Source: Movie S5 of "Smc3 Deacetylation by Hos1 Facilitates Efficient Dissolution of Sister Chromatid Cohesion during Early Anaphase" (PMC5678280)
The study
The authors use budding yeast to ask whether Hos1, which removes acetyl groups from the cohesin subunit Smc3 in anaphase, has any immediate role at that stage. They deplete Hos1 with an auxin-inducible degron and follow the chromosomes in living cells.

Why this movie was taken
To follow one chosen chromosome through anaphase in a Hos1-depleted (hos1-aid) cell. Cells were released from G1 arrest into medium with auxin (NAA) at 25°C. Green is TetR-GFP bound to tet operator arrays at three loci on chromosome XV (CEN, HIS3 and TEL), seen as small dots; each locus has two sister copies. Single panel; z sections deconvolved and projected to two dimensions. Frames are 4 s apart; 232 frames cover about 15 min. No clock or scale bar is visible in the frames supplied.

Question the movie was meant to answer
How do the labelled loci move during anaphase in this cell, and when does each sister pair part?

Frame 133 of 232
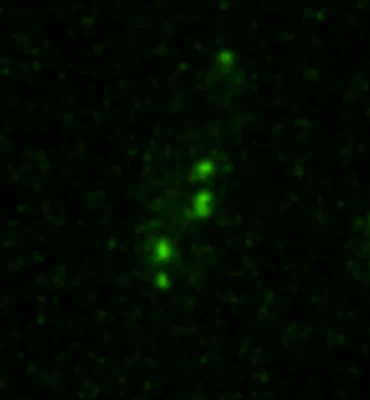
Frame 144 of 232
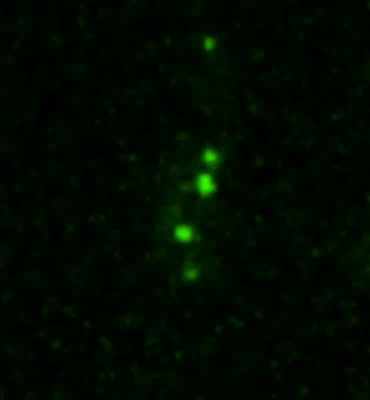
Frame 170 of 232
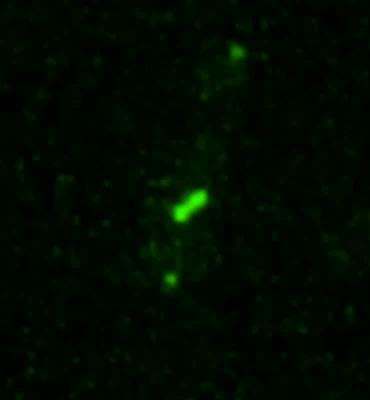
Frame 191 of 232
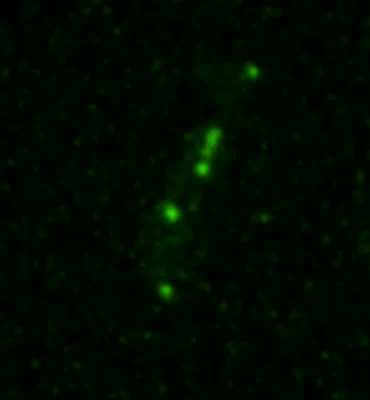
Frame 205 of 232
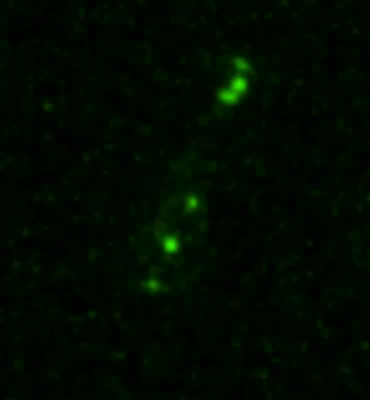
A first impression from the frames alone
The distal arm is compact while the proximal arm is still strongly stretched. From about frame 152 the arm loci form two tight groups, probably each HIS3 with its own TEL, while the CEN–HIS3 gap stays long. On the bud side at frame 159 that gap is many times the distance between the two foci of the group. The notes say only that the hold need not be at TEL. The mechanics go further: a single link at TEL would load HIS3–TEL and CEN–HIS3 in series, so both should stretch. Strong stretch only proximal to HIS3 points to load borne near or centromere-proximal to HIS3, to drag or crowding of the whole arm, or to regional differences in condensin compaction. It also means compaction need not run from centromere to telomere.

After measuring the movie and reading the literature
Outer chromosome arm folds up only briefly
In one dividing yeast cell lacking Hos1, the outer halves of two sister chromosome arms look compact for about 90 seconds while the inner halves stay long, but the outer half was long just before and one is long just after, so this does not show where the sisters are held together.

What could not be tested comes first. The movie has one colour, one Hos1-depleted cell and projected z, and nothing in it reports tension, cohesin or condensin. The cause of the shape changes is therefore inference.

When sister chromosomes part in budding yeast, each arm trails its centromere and can stay tied to its sister. The first reader saw a compact distal half (HIS3-TEL) beside a long proximal half (CEN-HIS3) and argued that the load lies near or proximal to HIS3.

The picture is real but brief. Two tight, separated pairs occur in 14 of 22 frames in 148-169, in 0 of 54 in 92-145, in 3 of 17 in 170-186 and in 0 of 8 in 188-195; over the reader's whole window it is 16 of 40. Bud CEN-HIS3 is 127 px against a group spacing of 12 px. The pairs probably hold HIS3 and TEL of one sister, because the inner foci, labelled TEL by the authors, split to join the outer ones.

The wider inference fails as a general statement. Distal distance exceeds 25 px in both arms in 53 of 71 earlier frames, and in the mother arm in 8 of 8 later frames, with TELs only 17 px apart before they part last. So distal compactness is a passing state. The wild-type cell has similar geometry in 15 of 31 frames and later a long distal bud arm.

Several results count against a neat story. The authors label the wild-type pairs HIS3-HIS3 and TEL-TEL, so that match may be one of geometry alone. After segregation, wild-type arms often show a low spacing ratio (15 of 19 mother frames, 8 of 15 bud), but this cell's mother arm does not (0 of 9). The scale is 42-53 px per µm depending on whether the 3 µm onset or the scale bar is used. On either, neither interval is shown to exceed the resting length given by Renshaw, so "stretched" is unproven for the proximal and the distal half alike.

What survives is narrow: for about 90 seconds a taut TEL-to-TEL link is an unlikely load bearer, if identities are right and z is ignored. Rivals are a link nearer HIS3, projection, and wrong identity.

Renshaw 2010 already described, on these same loci, extension and recoil passing along the arm, with residual cohesion varying between cells. The source paper shows this cell in Fig. 1D but has no panel between 9:00 and 12:00 and plots segregation times only. What remains is one cell in which both distal intervals fold again midway. That is a small new instance of a known kind, and I score it low.

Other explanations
(a) Residual link near or proximal to HIS3 in 148-169 only. For: groups apart in 14/22 frames with distal spacing about 12 px. Against: groups draw together (gap 59 px at frame 150, 14 px at 171) without recoil to the poles; final parting is at TEL. Untested: no cohesin or extra locus marker. About 20%.

(b) Projection hides a long distal segment in z. For: 0.7 µm z steps, projected. Against: both arms short together in 15/22 frames. Cannot be run on this file. About 15%.

(c) The groups are HIS3-HIS3 and TEL-TEL. For: authors use that labelling in wild-type. Against: in this cell the groups form by the inner pair splitting, and outer HIS3 order is labelled before and after. About 15-20%.

(d) Fixed regional difference in condensin compaction. Against: extended distal arms before and after. Untested (no condensin mutant). About 5%.

(e) Deconvolution or saturation artefact. About 3%.

These overlap and do not sum to one.

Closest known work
Nearest: PMC2938479 (Renshaw 2010, opened; text only, figures not seen). Same arm, same three loci, 4 s movies. CEN-HIS enlarges, shortens as HIS-TEL enlarges, then TELs part; only a small region stretches at a time; residual cohesion sites vary between cells and may lie away from HIS; recoil needs condensin. It covers proximal-long with distal-not-yet-extended and non-uniform extension. Left over: both distal intervals folding again after having been extended, in one Hos1-depleted cell, not described in the passages I read.

PMC5678280 (source, opened): same cell, segregation delay, no interval lengths found.

PMC4755758 (opened): budding yeast chromosome IV arm stretches at anaphase onset then contracts; one interval.

PMC10662949 (opened): fission yeast sister telomeres can part separately from arms; different organism.

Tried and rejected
- First four-spot fit gave no output; replaced by a seeded fit.
- Brightness as locus identity: all arrays tetO112, amplitudes overlap.
- Treating 170-186 as two sister groups: only 3/17 frames qualify.
- Ratio as a general tension measure: mixed result (wild-type late arms often low, this cell's late mother arm 0/9).
- My earlier statement that the scale bar agrees with 3 µm in frame 1: wrong; the zoom gives about 2.4 µm, so a range is now used.
- Frame 201 in a check: I typed TEL as (192,185); the detected peak is (192,192). My earlier note that they matched was wrong. The ratio becomes about 0.65; not used in any claim.
- Wild-type lengths not converted to µm.

